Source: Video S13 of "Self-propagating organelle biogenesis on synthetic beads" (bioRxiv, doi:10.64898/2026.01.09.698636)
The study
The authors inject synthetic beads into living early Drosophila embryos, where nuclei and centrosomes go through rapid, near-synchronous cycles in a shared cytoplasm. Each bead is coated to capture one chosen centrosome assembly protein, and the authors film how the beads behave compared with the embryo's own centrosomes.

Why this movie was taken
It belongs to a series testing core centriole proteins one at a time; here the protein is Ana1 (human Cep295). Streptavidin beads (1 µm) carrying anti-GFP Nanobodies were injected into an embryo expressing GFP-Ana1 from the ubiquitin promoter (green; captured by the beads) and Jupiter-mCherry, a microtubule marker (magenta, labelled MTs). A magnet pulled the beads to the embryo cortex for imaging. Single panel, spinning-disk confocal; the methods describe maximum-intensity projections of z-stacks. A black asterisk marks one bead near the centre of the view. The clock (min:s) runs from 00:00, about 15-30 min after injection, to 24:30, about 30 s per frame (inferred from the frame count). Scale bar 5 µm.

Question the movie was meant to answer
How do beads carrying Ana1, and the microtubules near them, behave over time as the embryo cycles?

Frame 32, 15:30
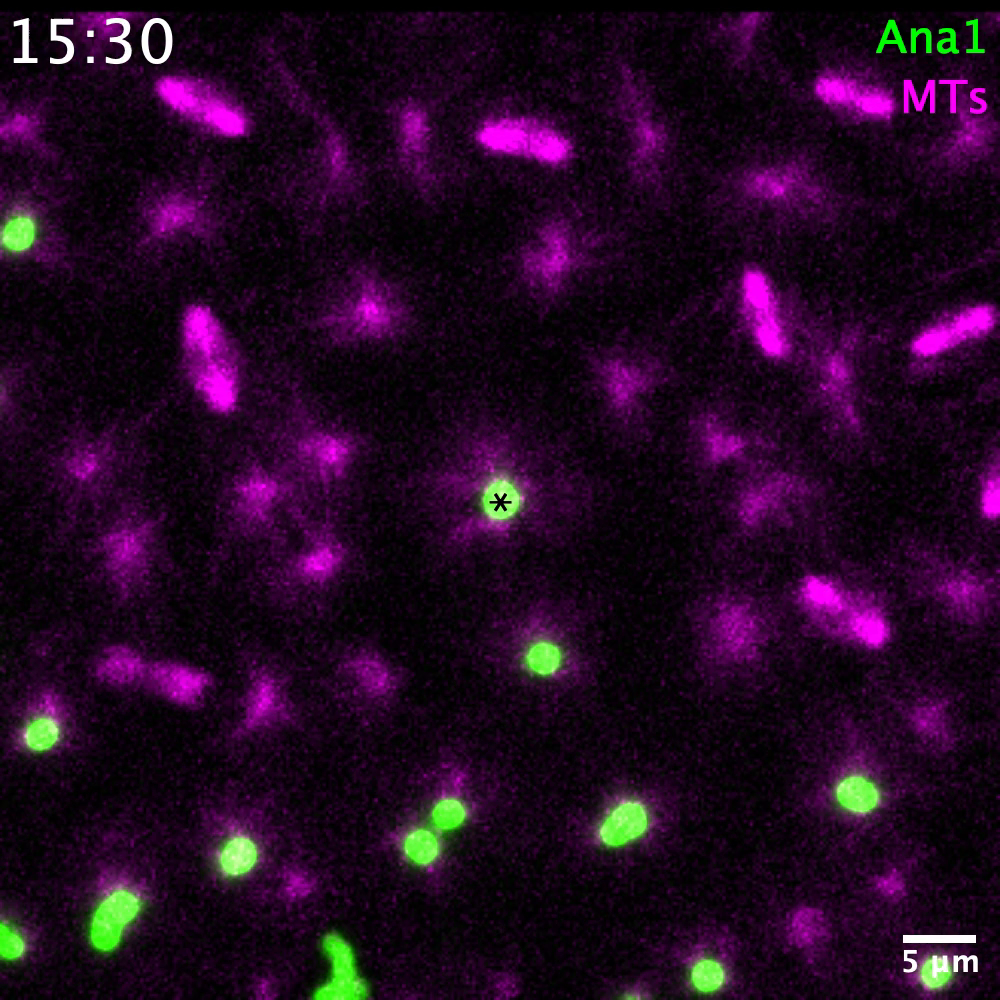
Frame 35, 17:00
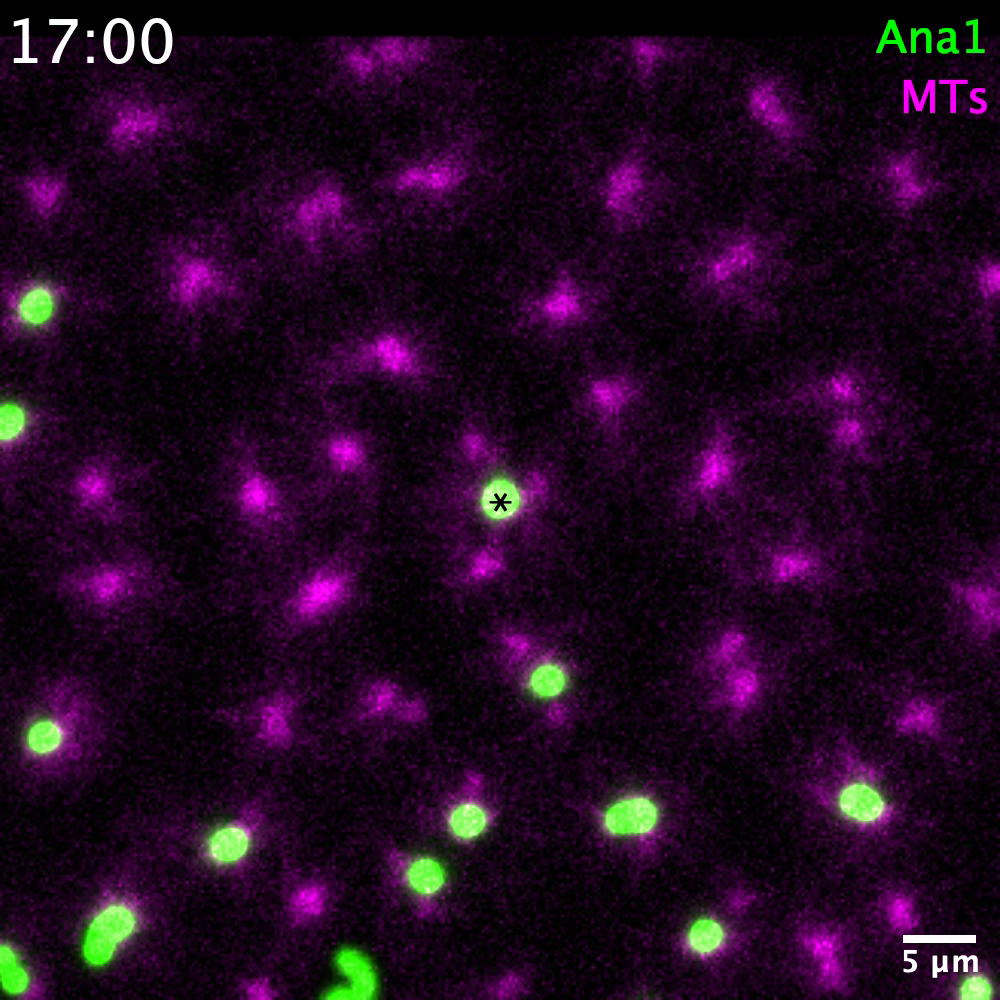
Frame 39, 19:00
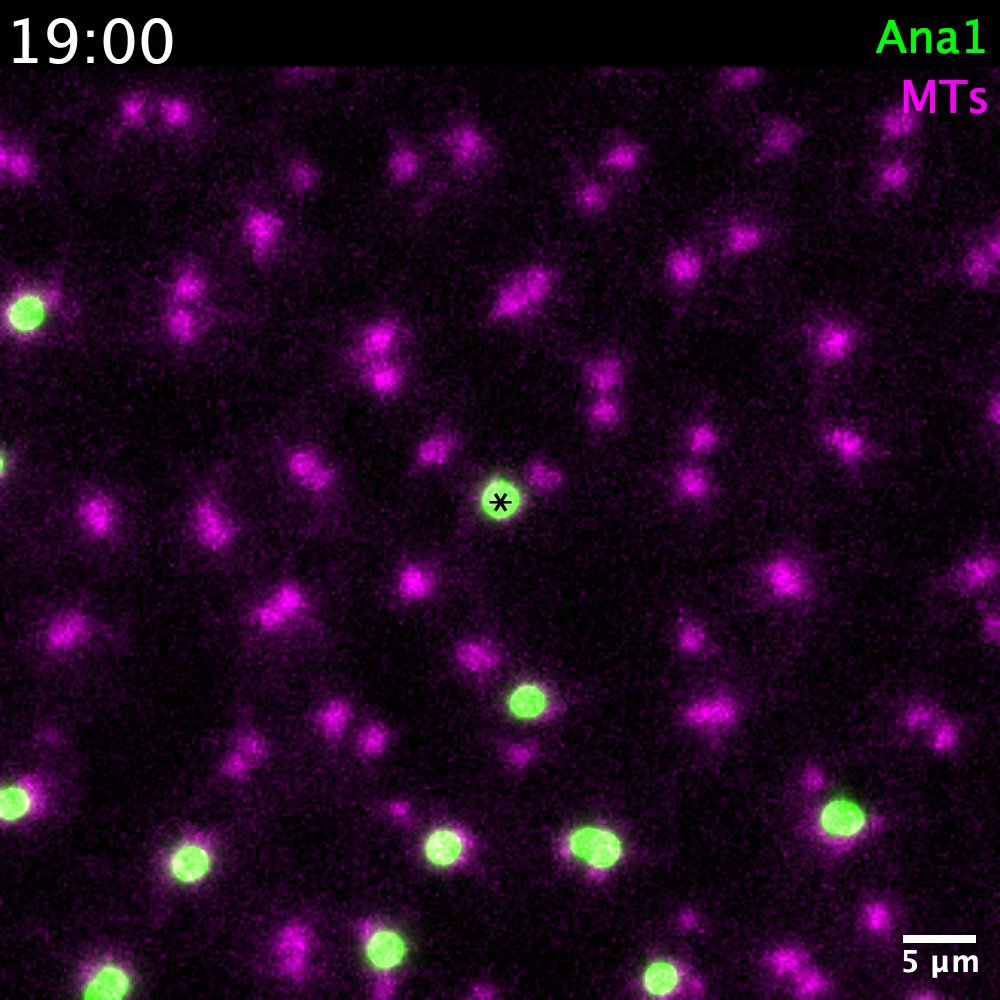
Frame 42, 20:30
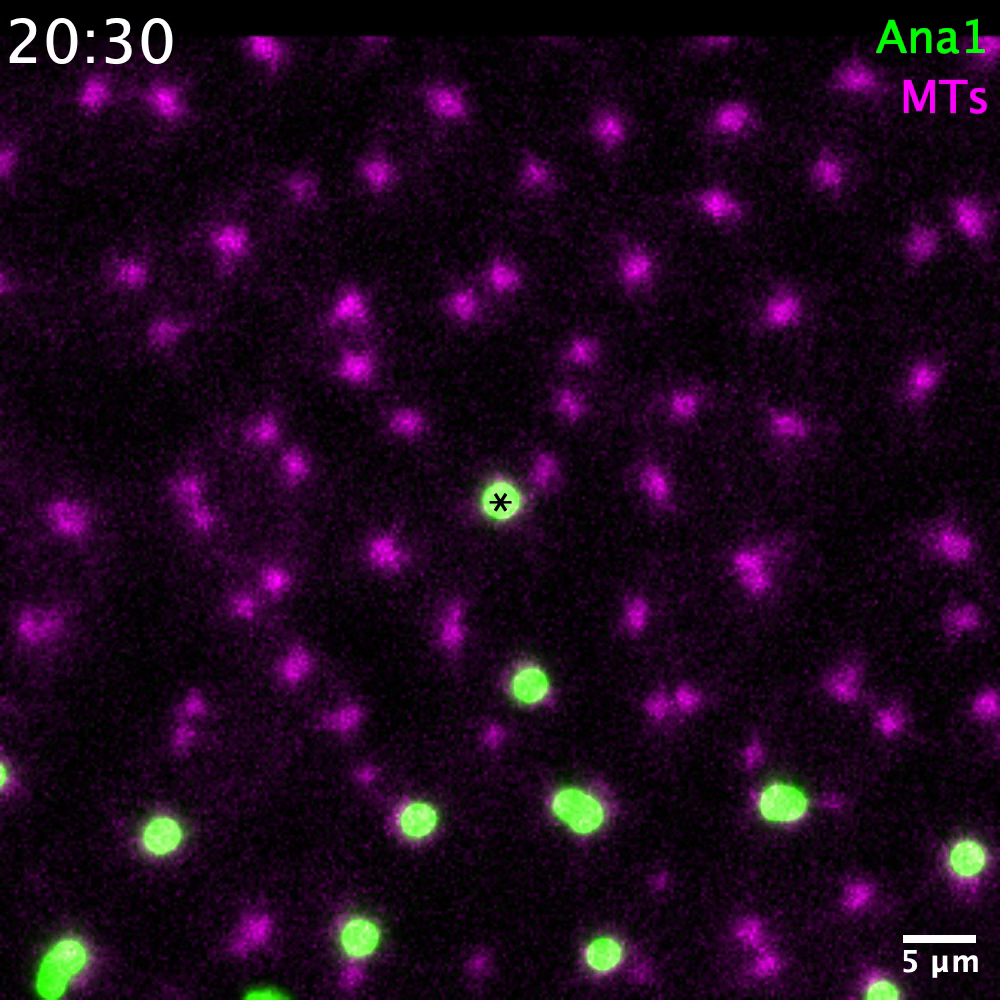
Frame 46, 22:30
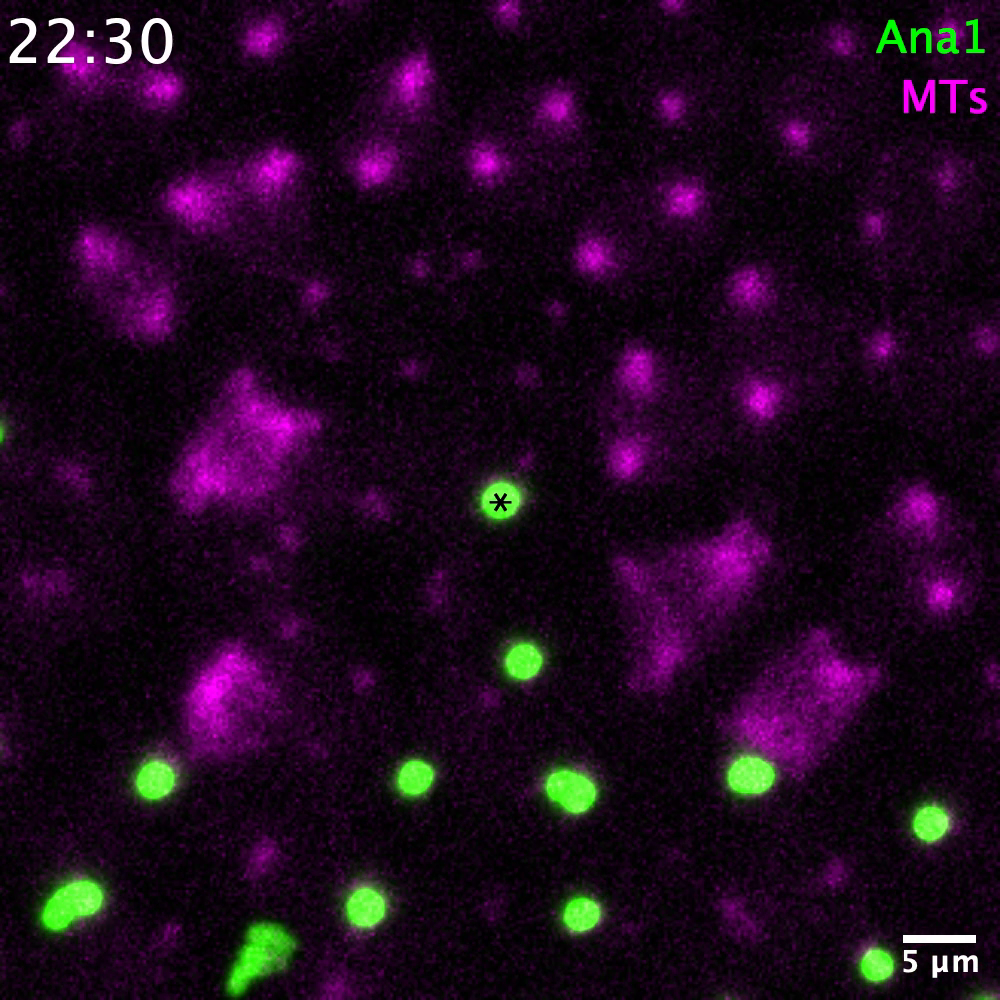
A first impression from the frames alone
One Ana1 bead yields several microtubule-organising foci at once. Seen: the asterisked bead's aster condenses into upper, lower and right-hand foci by frames 35-36, while the bead below, with a weak halo, yields two. The lower focus strengthens after leaving, and no neighbouring centrosome visibly arrives. Part of the apparent release is movement of the centred bead. Inference: one captured centriole duplicating once per cycle should give fewer foci. Several centriole-like particles assembled or held on one bead fit better, although shed scaffold could explain some foci. GFP in the foci cannot be judged, because the embryo's own centrosomes show none at this display.

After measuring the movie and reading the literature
Some coated beads shed several centrosome-like particles
In this fly embryo, two of six tracked beads coated with the centriole protein Ana1 released two or three separate microtubule-organising particles in one cell cycle, a behaviour the source paper already describes and counts.

As the embryo leaves its third filmed mitosis, the asterisked Ana1 bead carries one diffuse microtubule halo. Over two minutes this becomes three compact foci: above, below and to the right. The upper moves from 2.9 to about 4.5 µm from the bead and the lower from 2.7 to 6.1 µm. Both more than double in contrast, and the gap between them grows from about 5.2 to 8.8 µm. Because the view is centred on the bead, that gap is the safer measure. Neighbouring asters barely shift, and none is detected approaching. The bead below yields two foci.

This is not what every bead does. Of six tracked single-looking beads, two release two or more foci; the others give one, at most one, or none that lasts. A static count near beads shows no general excess over random points. In the first interphase the asterisked bead gives three and its neighbour one; in the second, no multiple release is clear. The asterisked bead also looks slightly larger than some singles, so a stacked pair is possible there, but the normal-sized bead below still gives two.

In other movies, an Ana2 bead sheds two foci and an Asl bead array sheds Sas-6-positive ones. By eye, Polo beads shed none, and Asl beads unable to bind Plk4 keep a halo but release nothing.

The reader's inference is the authors' own. They call the particles CLiPs, say 1 µm beads frequently produce several, and count them for Ana1 beads: Fig S7 shows zero to four per cycle, with roughly half giving two or more by eye, and smaller beads giving fewer. Our 2 of 6 is too small to compare with that. Their mechanism is that Ana1 brings Asl (Figs 6A, S10) and Asl brings Plk4, which condenses into several dots, each able to seed a particle (Fig 5). This follows a published reaction-diffusion model (PMC10659181).

What is seen here is emergence and separation of foci. Untested in this movie are their centriole content, the role of Plk4, and arrival from other focal planes. Shed PCM is unlikely, since Spd-2 beads make halos without CLiPs (Fig S8), although some particles in Fig S3 organise microtubules with almost no Sas-6/Ana2, so a weak focus could lack a full core. The finding is real for a minority of the beads tracked, the reading is supported by the paper's experiments, and nothing in it is new.

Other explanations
1) Captured embryonic centrioles: no in-plane arrival at frames 30-34; Polo beads shed nothing; in the paper Sas-6/Ana2 beads under Plk4 RNAi and Asl-ΔPlk4 beads make no CLiPs (Fig 5A,D). Arrival from another z-plane or before the movie is not excluded for a single focus. About 4%. 2) Shed PCM without a centriole core: Spd-2 beads organise microtubules but make no CLiPs (Fig S8; at least 50 beads), and Asl-ΔPlk4 beads keep halos without foci. But the paper's Fig S3 shows some particles born with essentially undetectable Sas-6/Ana2 that still organise microtubules, so a weak focus such as the right-hand one could be of this kind. About 4% as the main cause. 3) Chance neighbours, or the bead itself moving: the upper and lower foci separate by 3.6 µm while the field shifts little. About 1%. 4) Two stacked beads at the asterisk would reduce the count per bead there, but not at the bead below.

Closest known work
Nearest: the source preprint 10.64898/2026.01.09.698636 (opened), same beads, protein and result; nothing is left as new. PMC10659181 (opened): Turing model in which raised PLK4 gives multiple PLK4 foci; same logic, but centrioles rather than beads. PMC7328145 (opened): Sas-6/Ana2 particles that organise PCM and microtubules, are not centrioles and do not need Plk4; no beads. PMC1885955 (abstract only): overexpressed DSas-6, DSas-4 or Sak gives overduplication and de novo centrioles. PMC4958303 (abstract only): Ana1 and Asl at centrioles.

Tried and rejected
The first script returned no output. A fine-scale detector gave noise peaks and was replaced. Counting foci in a 2-5 µm shell against random points was not decisive: random mean near 1 in crowded cycles, and in the Polo movie 0-2 beads qualified per frame, with counts up to 2 at frames 18-20 from endogenous centrosomes nearby. The Polo and Asl-ΔPlk4 controls therefore rest on viewing, not on counts. In the Ana2 movie the same count was also not clearly above random. GFP in the released foci was not resolved.

